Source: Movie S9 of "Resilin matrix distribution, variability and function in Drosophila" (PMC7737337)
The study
Resilin is an elastic extracellular protein matrix of insect cuticle, known from joints, wing articulations and adhesive structures at the limb ends. Its monomer is Pro-Resilin. The authors map tagged Pro-Resilin in Drosophila melanogaster and examine flies in which the gene is knocked down or mutated.

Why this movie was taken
It records the behaviour of live adult flies homozygous for pro-resilin CC-ATG, a Crispr/Cas9 allele with a two-base deletion near the start codon that causes a frameshift and a premature stop. Companion movies show wild-type flies (S7) and a second allele, affecting the chitin-binding domain (S8). Several unrestrained flies are in a lidded polystyrene multi-well plate; parts of neighbouring wells are also in view. Single panel, filmed with a digital microscope camera in ordinary light; there is no fluorescent marker. A date and clock are printed at top left and run for about 10 s, though the digits are blurred. No scale bar is given.

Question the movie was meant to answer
What do the posture and movement of adult flies homozygous for this allele look like?

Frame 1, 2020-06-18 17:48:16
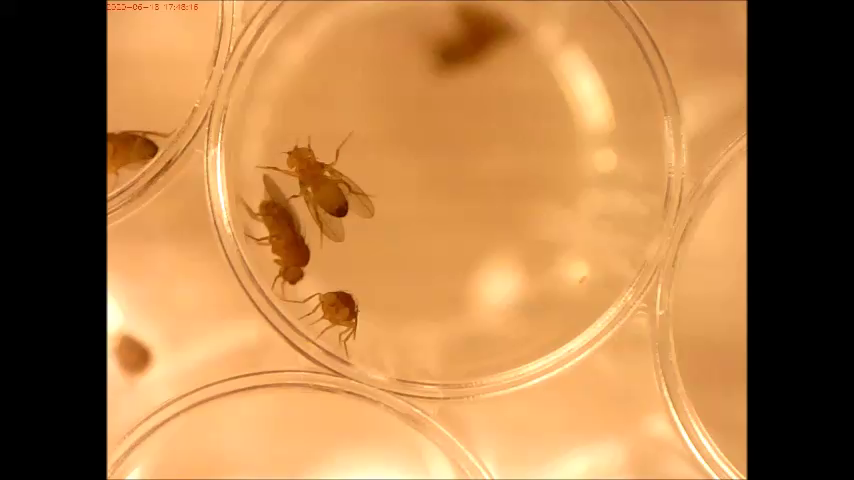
These are adult *Drosophila* whose cuticle is expected to lack most or all Pro-Resilin. Epidermal cells normally secrete Pro-Resilin into the cuticle matrix, where it associates with chitin and, as known for insect resilins, is cross-linked through tyrosines into a rubber that stores energy and recoils. At the wing hinge and leg joints, such elastic pads work with muscle and stiff sclerites to return parts to rest; at the tarsal tips, they probably help adhesive structures conform to a surface. The frameshift near the start codon should stop synthesis almost at once, so the movie asks whether posture and walking suffer when muscles and nerves are not the direct target.

The mutants have reached adulthood with fully expanded wings and jointed legs. This fits reports that losing Pro-Resilin is not lethal, perhaps because other tyrosine-linked proteins remain in the matrix (PMC9539844). Three flies stand near the well wall with legs extended. One, apparently seen from below because its abdomen overlies its wings, holds the wings apart in a V, whereas wild-type flies in a plate like this keep them stacked over the back. Pro-Resilin mutants are known for such a held-down wing posture (PMC9539844), so altered hinge mechanics are the likeliest cause, although one frame cannot exclude a momentary pose. A neighbour seen side-on shows a wing nearly edge-on, which does not reveal whether its wings are stacked. The third is seen nearly end-on, which makes it look smallest. Movement and grip cannot be judged from one frame.

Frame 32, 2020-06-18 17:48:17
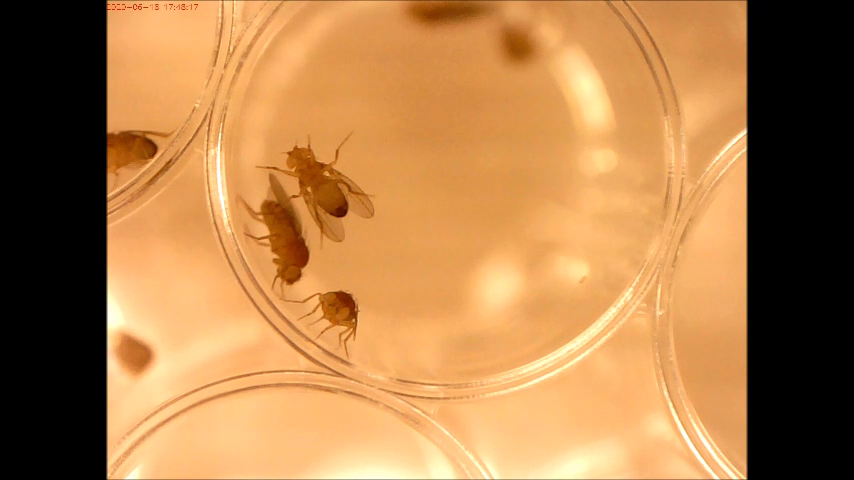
The mutants can still move: at the far side of the well, what look like two out-of-focus flies at another depth begin overlapped and draw apart within about a second. The rounder one shifts by roughly half a body length or more, at the pace of a slow walk, so nerves and muscles are evidently driving some movement without normal Resilin. Blur hides the legs, so coordination and footing cannot be judged, and one of the two shapes could be a reflection in the wall.

The three sharply seen flies stay put, with leg positions almost unchanged; the side-on fly shifts its body and wing only slightly. Standing still is normal for flies and is not in itself a defect. The spread-wing fly keeps its V unchanged, which argues against a brief wing flick. Weak elastic return at the hinge is possible, but so is a sustained posture held by the steering muscles.

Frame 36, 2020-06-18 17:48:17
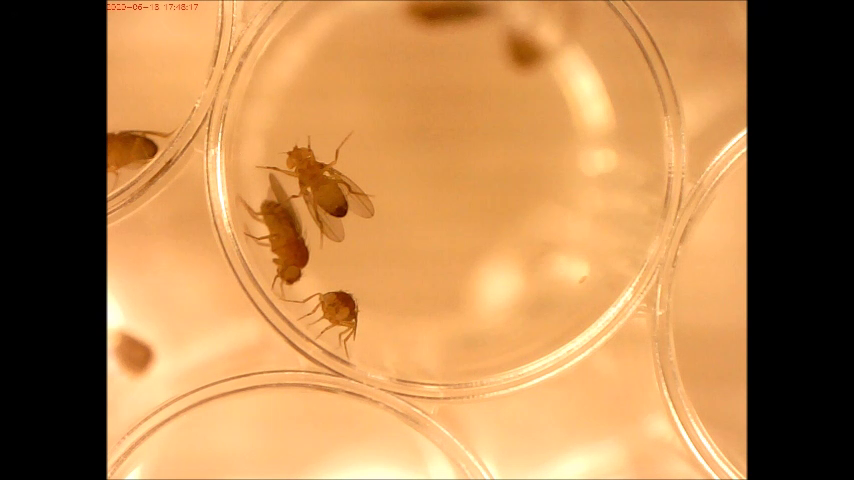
The rounder out-of-focus mutant is still on the move, though only slightly. Within this same clock second it shifts by a fraction of its body length, further from its elongated neighbour, and its outline changes a little, as if it were also turning. Continued movement in the same direction fits walking better than a single twitch, so leg motor output is probably still driving it. Its legs cannot be resolved, so this says nothing about stepping or tarsal grip.

The three sharp flies hold their postures, with legs extended and one pair of wings still in a V. Over less than a second this adds little: healthy flies also pause this long, and a held wing angle could come from muscle tone or from altered hinge mechanics. A leg or wing movement followed by a return to rest would be more telling, because elastic recoil is where missing Resilin should matter.

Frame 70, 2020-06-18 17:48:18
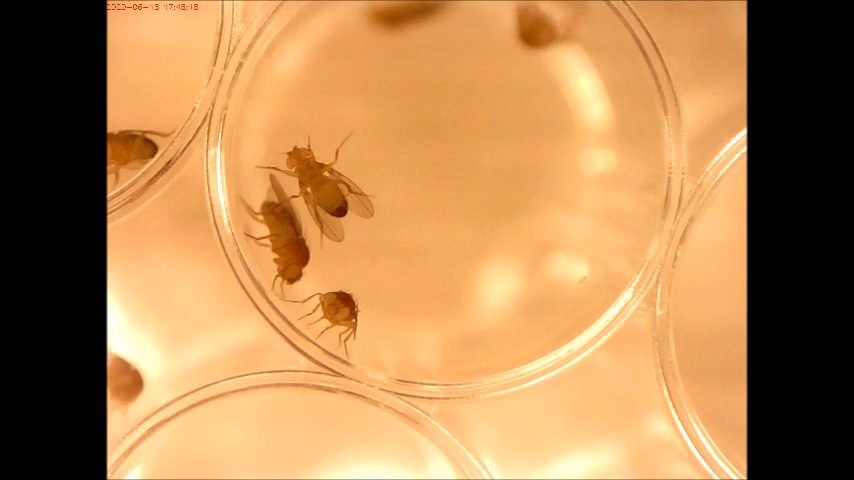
Locomotion now starts in a further fly and continues in the two far-side mutants, so the motor circuits can begin and sustain movement without normal Resilin. A blurred fly outside the central well, presumably of the same genotype, holds almost still for about two-thirds of this interval, then shifts steadily by about a quarter of a body length over the rest. A pause followed by displacement fits a walking bout triggered by descending commands to the leg circuits.

The rounder far-side fly keeps edging outward while its elongated neighbour moves the opposite way and tilts slightly. Their different paths make two independent walkers more likely, though a wall reflection is not excluded. Their depth is unknown and their footing unresolved, so grip cannot be judged.

The three sharp flies remain still, legs extended and the V-shaped wings unchanged, so joint and hinge recoil remain untested.

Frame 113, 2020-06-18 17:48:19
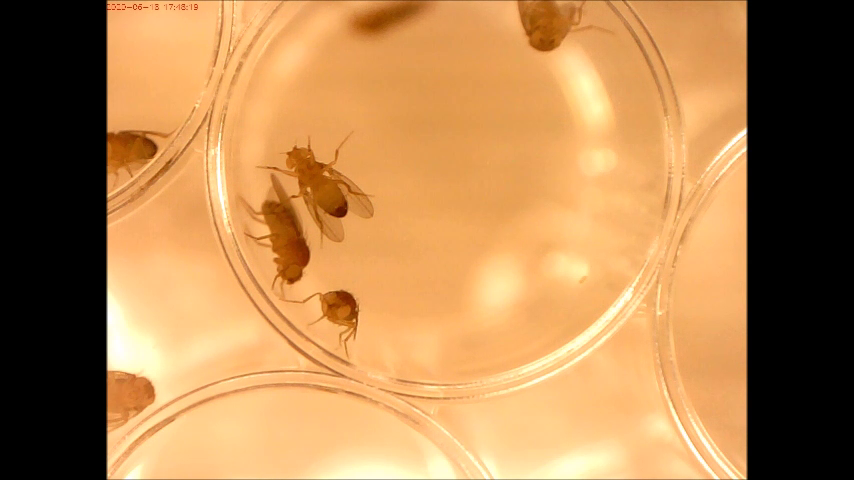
Two mutants now reorient using visible leg movements, so without normal Resilin their leg joints still flex and extend well enough to turn the body. The rounder far-side fly swings round more than it travels and comes into focus, with legs reaching out to either side and then repositioned. Its sharpening suggests that it is also changing height, perhaps along the wall. The fly outside the central well turns through several views, ending with its head apparently toward the centre and legs in sight. Such pivots probably need different stepping on the two sides, although individual footfalls and grip remain unclear.

In the sharp group, the smallest fly draws in one or two legs late in the interval and shifts its head slightly while its other feet stay put. This looks like active repositioning, not passive recoil. Its two neighbours hold still, with the V-shaped wings unchanged. The elongated far-side fly drifts and tilts independently, further weakening the reflection explanation.

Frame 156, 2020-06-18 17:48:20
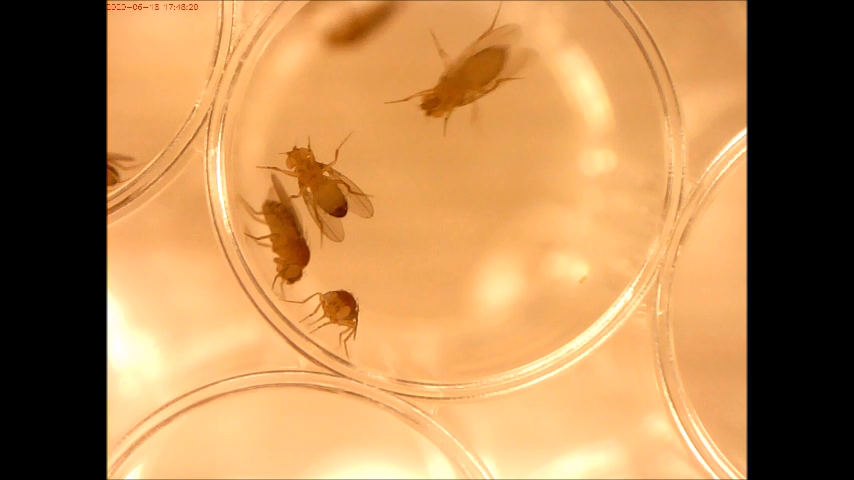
A mutant now makes a sustained walk: the rounder far-side fly turns inward, then crosses about a body length into the open well, speeding up until it covers about three body lengths per second at the end. Its legs reach forward and sideways and change position while its body stays level, so the motor circuits and leg joints can produce a directed bout without normal Resilin. Whatever surface it is on, its tarsi grip well enough to hold and propel it, although subtle slipping or gait defects would need footfall tracking.

Its wings come into view and project beyond the abdomen on both sides while it walks, whereas walking wild-type flies in a similar plate keep them stacked. A second fly with parted wings makes the held-down wing posture known for Pro-Resilin mutants (PMC9539844) the likeliest reading, although blur and viewing angle still limit the comparison.

The smallest fly puts both legs it had drawn in back down, one of them in a new place, with its body nearly still. The legs were up for less than half a second, perhaps for a brief rub or adjustment. The fly outside the well walks out of view, and one in the neighbouring well turns and largely withdraws. The other two sharp flies remain still.

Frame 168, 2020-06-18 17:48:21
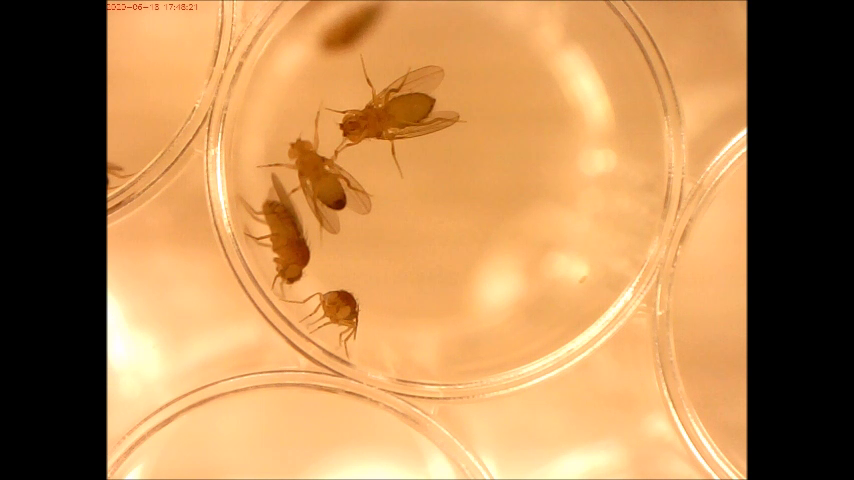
The walking mutant reaches the spread-wing fly, and a social touch response probably follows. The walker comes on at an even, fast pace of about three body lengths per second, swinging its legs to new positions, then stops short and extends a foreleg until its tip meets or overlaps its neighbour's foreleg. Only after that does the long-motionless neighbour swing a foreleg forward and shift and rotate its body slightly, within about an eighth of a second. In wild-type flies, touch-sensitive leg neurons can trigger movement when another fly makes contact, and foreleg tarsi also taste. Such a pathway could be acting here, though vision or coincidence could also explain the timing.

The walker is now sharp, with its abdomen overlying clearly parted wings, so it too appears to be seen from below. Its wings stay apart through stepping, with their tips about half a body length from each other, and the neighbour's V persists as its body moves. This strengthens the case for a shared held-down wing posture, although muscle tone could contribute. The side-on fly and the smallest fly stay almost still.

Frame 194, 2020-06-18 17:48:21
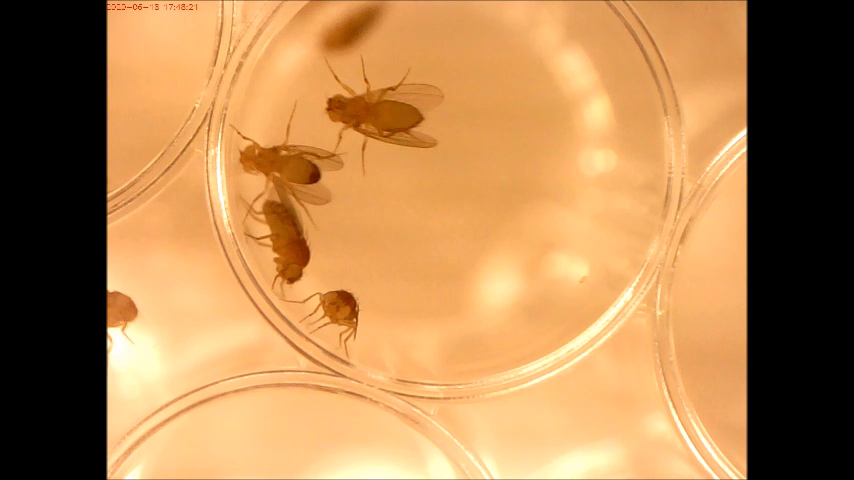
The touched mutant now turns away from the walker and steps toward the wall, which makes an avoidance response to contact more likely than coincidence. Its body pivots by roughly 40 degrees within about a third of a second, fast enough to blur its forelegs and one wing; it steps a little closer to the wall, then stands with its forelegs reaching ahead. Touch-sensitive neurons in the leg probably feed the turning and walking circuits, though vision could contribute. Leg joints expected to lack Resilin therefore still allow a fast, directed turn.

The walker first follows a short way, then pauses for about a third of a second. Late in the interval it swings its head away by about 25 degrees, turning about its own middle with its legs replanted and without losing ground. Both flies keep their wings parted throughout; the turning fly's wings rotate with its body and do not fold. The posture thus outlasts vigorous movement, but muscle tone remains possible.

The side-on fly barely moves although its neighbour's wing and leg now overlap it. Outside the well, a fly walks into view.

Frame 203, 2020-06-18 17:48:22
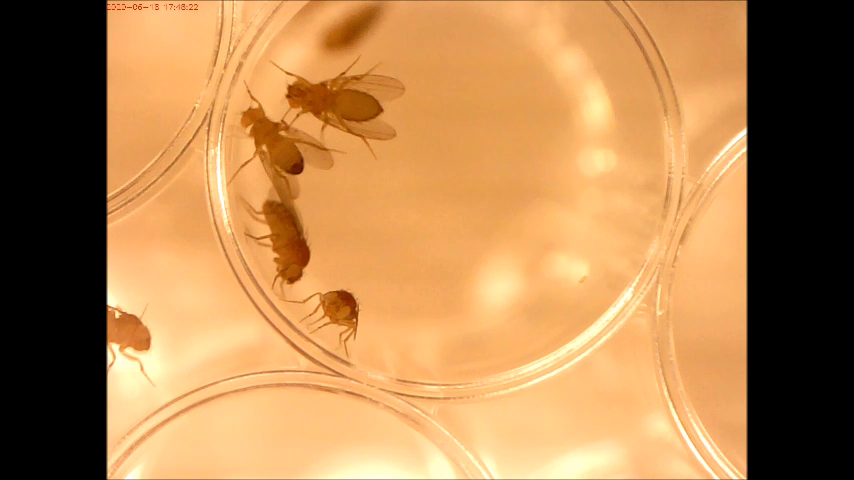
The two interacting mutants start moving again after a brief pause, so their leg circuits and joints can restart coordinated stepping without normal Resilin. The walker closes in by nearly half a body length, replanting its legs until a foreleg reaches its neighbour's leg and then the wing base. Over the same period the neighbour pivots by roughly 30-40 degrees, from facing the wall to facing along it. This turn brings its head toward the walker's side, so its movement is not simple avoidance; wall-following or contact-guided turning fits too.

The neighbour's dark, rounded abdomen tip suggests a male and the walker's pale, pointed one a female, so foreleg taste could contribute. Both hold both wings apart, unlike the one-wing extension of courtship song, and neither pair folds during stepping.

The side-on fly stays still under its neighbour's wing, and the smallest fly also rests. The fly outside the well walks further into view.

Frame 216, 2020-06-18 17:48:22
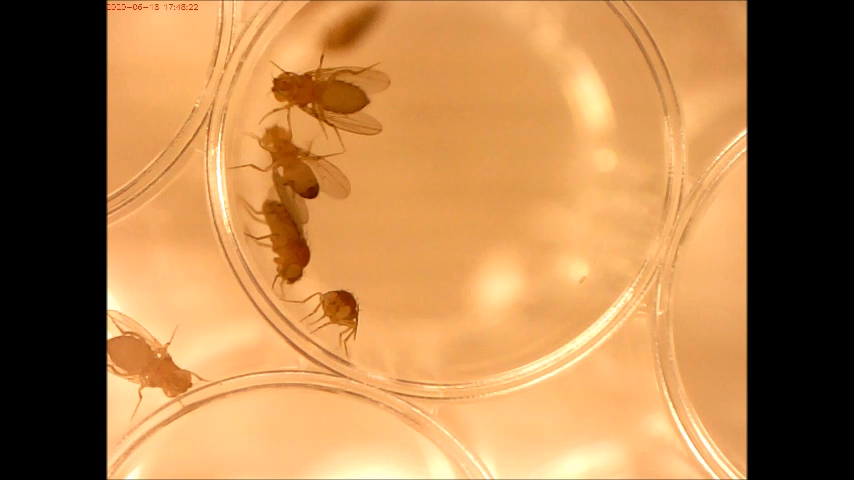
The presumed male now backs away from the walker, which favours avoidance of her contact. While the walker's foreleg overlaps his head and forelegs, he turns about 20 degrees toward her, then retreats by roughly a quarter to a third of a body length, abdomen first, with his forelegs blurring as they swing. In wild-type flies, descending neurons that drive backward walking receive both mechanosensory input and visual input about looming objects (PMC7710706), and a similar circuit is probably acting here. Leg joints expected to lack Resilin therefore support reverse as well as forward stepping. The walker edges forward, so both animals contribute to the changing contact.

A faint membrane shows briefly on the male's wall side, possibly a wing opening and returning, but overlap with the side-on fly leaves hinge recoil unproven. His other wing stays parted. The fly outside the well walks a little over half a body length with a wing also held out from its abdomen, adding to the evidence for a shared posture. The side-on and smallest flies rest.

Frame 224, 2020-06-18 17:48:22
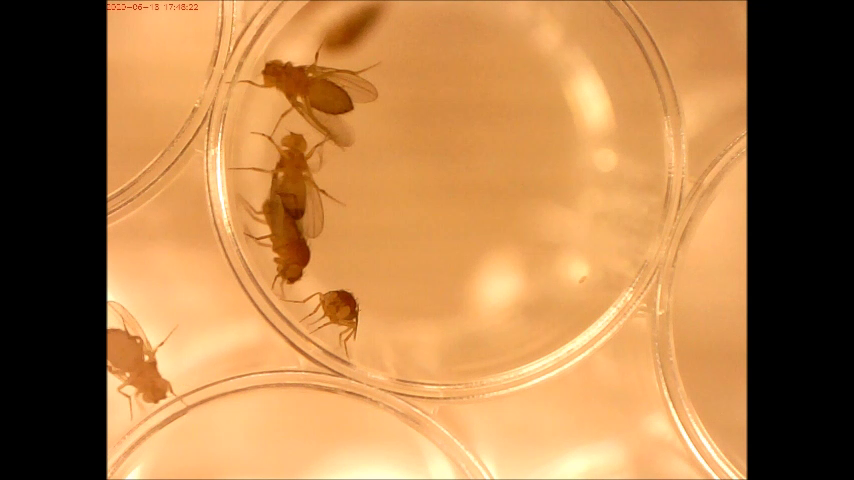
The two mutants break off their contact, each by pivoting within about a quarter of a second, so their leg joints keep supporting coordinated turns. The presumed male swings his body about 30 degrees into line with the wall, backing his abdomen over the side-on fly's rear. The walker turns her head away by about 15 degrees and steps a foreleg toward the wall. Touch input to the leg circuits probably shapes both turns, although each fly could equally be following the other's movement.

As he turns, the male's visible wing comes to lie closer to his abdomen, so that wing is not locked in place; the other is hidden against the side-on fly. Steering muscles, elastic return or body roll could each narrow the angle, so this does not test the hinge alone. The walker's near wing blurs and tilts where his foreleg meets it, perhaps pushed by him.

The fly outside the well also pivots, wing still held out. The side-on fly stays put despite the overlap.

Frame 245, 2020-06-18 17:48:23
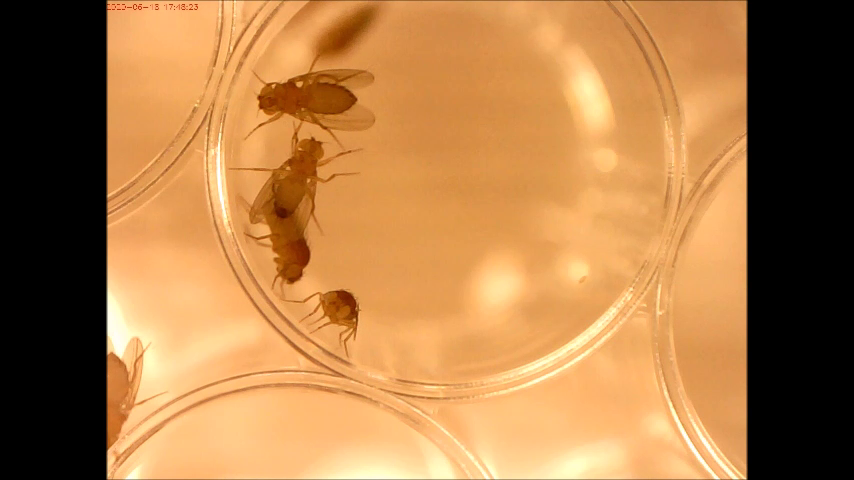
The walker (presumed female) keeps her parted wing posture through another quick turn, so neither contact nor turning makes her fold. Her near wing stays wide and sharpens after the male's foreleg leaves it, so his push alone does not explain the angle. She then pivots by nearly 30 degrees within about a quarter of a second, bringing her body across the well with her head to the wall. Her wings draw in a little as she turns and spread again by the end; their tips stay about half a body length apart and never come together over the back. A change this small could be steering muscle action or body roll, and it does not test elastic recoil.

The male turns about 20-30 degrees toward her rear and replants his forelegs, one of which again meets her hind leg, so the break in contact was brief. Touch, taste or sight could guide this; he extends no single wing as in song. Both his wings now show, one on each side, with their tips also more than half a body length apart.

The fly outside turns and largely leaves view. The side-on and smallest flies rest.

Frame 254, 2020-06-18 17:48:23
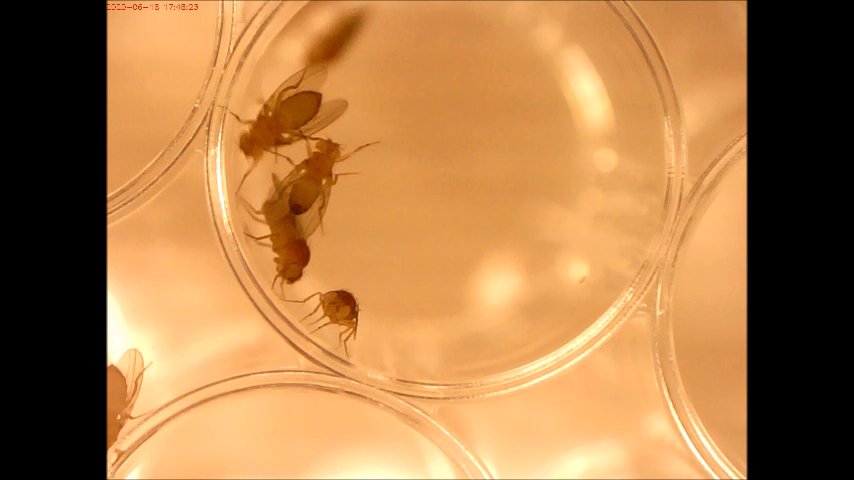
The walker (presumed female) goes straight from one turn into another along the wall, so leg joints expected to lack normal Resilin support a continuous run of stepping and steering. She first steps toward the wall, then her body swings by roughly 40 degrees in all, bringing her head toward the side-on fly as a foreleg reaches ahead. Touch from the wall or from the male's foreleg could steer her; wall-following and a contact response are equally plausible.

The male stays almost still until her turn brings her legs beside his head and wing. He then shifts away from the wall by a fraction of a body length and rotates slightly, uncovering the side-on fly's rear. That order suggests touch, or a light push, made him step.

Her wings stay parted on both sides of the abdomen through the turn and do not close over the back. The posture is therefore held while she steers, leaving hinge recoil untested. The side-on fly, even when uncovered, and the smallest fly stay put.

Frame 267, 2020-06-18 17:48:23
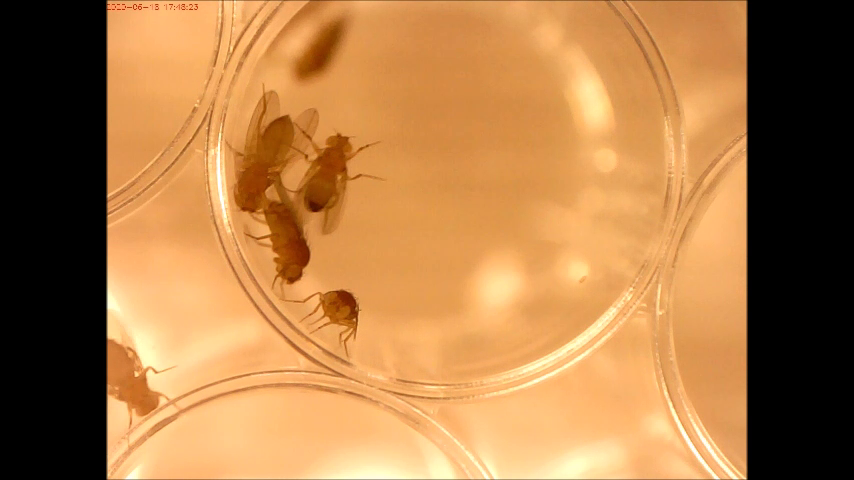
The walker (presumed female) follows through on her turn and advances steadily along the wall, so coordinated stepping again survives the expected lack of normal Resilin. She turns a further 30 degrees or so, most of it at the start, while covering a little under half a body length at about one body length per second, until her head and forelegs overlap the side-on fly's rear. Wall contact could be guiding her through leg touch receptors, though attraction to a neighbour is equally possible.

The male barely moves at first and steps into the open well only as she comes fully alongside. Repeating the earlier order, this strengthens the idea that contact or crowding makes him step aside. Her wings stay parted at much the same angle as she turns, so turning alone does not set that angle.

The side-on fly does not respond even where the female overlaps it; it may be quiescent, weak or at another depth. The fly outside turns back into view, swinging its head along the neighbouring well's rim with its forelegs spread.

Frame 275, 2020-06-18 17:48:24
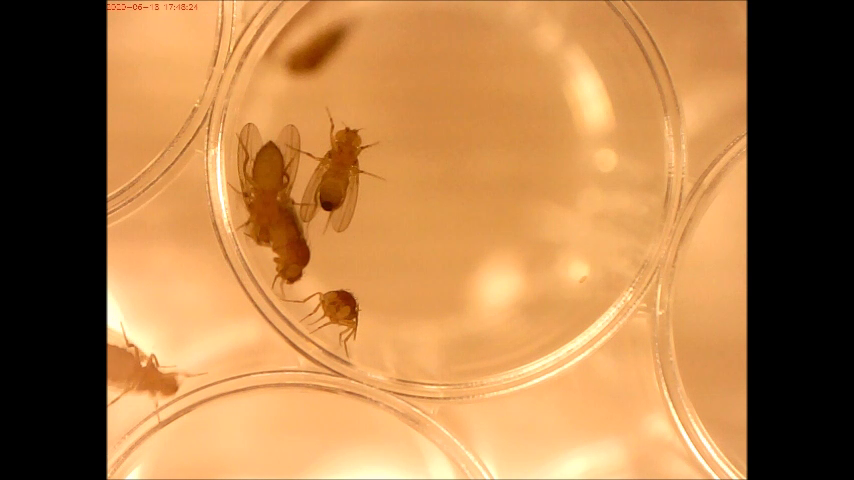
The walker (presumed female) carries her wall-guided bout on to and over the side-on fly, so leg joints expected to lack normal Resilin keep producing stepping in a crowded spot. In one continuous move she turns by roughly 20 degrees into line with the wall and advances by about a third of a body length until her head and thorax overlap its abdomen. It still does not visibly react, so it is either unresponsive or at another depth and untouched.

The male turns slightly as she pivots, then swings a foreleg ahead of his head while another leg stays over her wing. This again fits contact-evoked repositioning, although he could be starting his own step.

Both flies now show two wings parted fairly evenly beside the abdomen. This bilateral posture is less easily blamed on body roll, and it contrasts with the single stacked outline of wild-type wings in a similar plate.

The elongated far-side fly and the one outside also turn; the smallest rests.

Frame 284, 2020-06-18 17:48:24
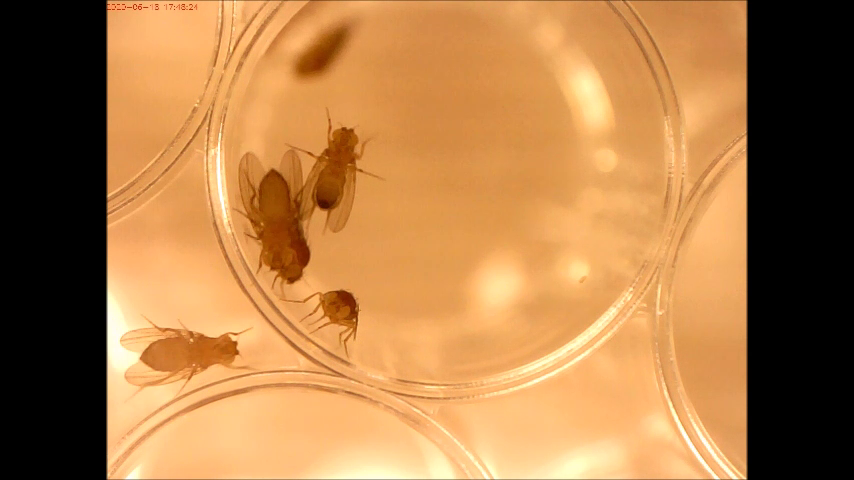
The fly outside the well makes the fastest move of this interval, so stepping and steering again work together without normal Resilin. It covers about three-quarters of a body length in roughly a quarter of a second, first along the neighbouring well's rim and then turning roughly 20-25 degrees away from it, with forelegs reaching ahead. Both its wings now show, parted on either side of the abdomen. This makes it a third walker with the bilateral posture, so a shared effect of the genotype is more plausible than one fly's momentary muscle tone.

The presumed female advances evenly by about a quarter of a body length until her head nearly reaches the side-on fly's head. That fly is neither displaced nor seen to react, which favours a different depth over unresponsiveness. Her underside faces the camera, so she probably grips a transparent surface nearer to it; whether she hangs from a lid is unknown.

The male draws in a foreleg and shifts slightly, perhaps touched by her. The smallest fly rests.

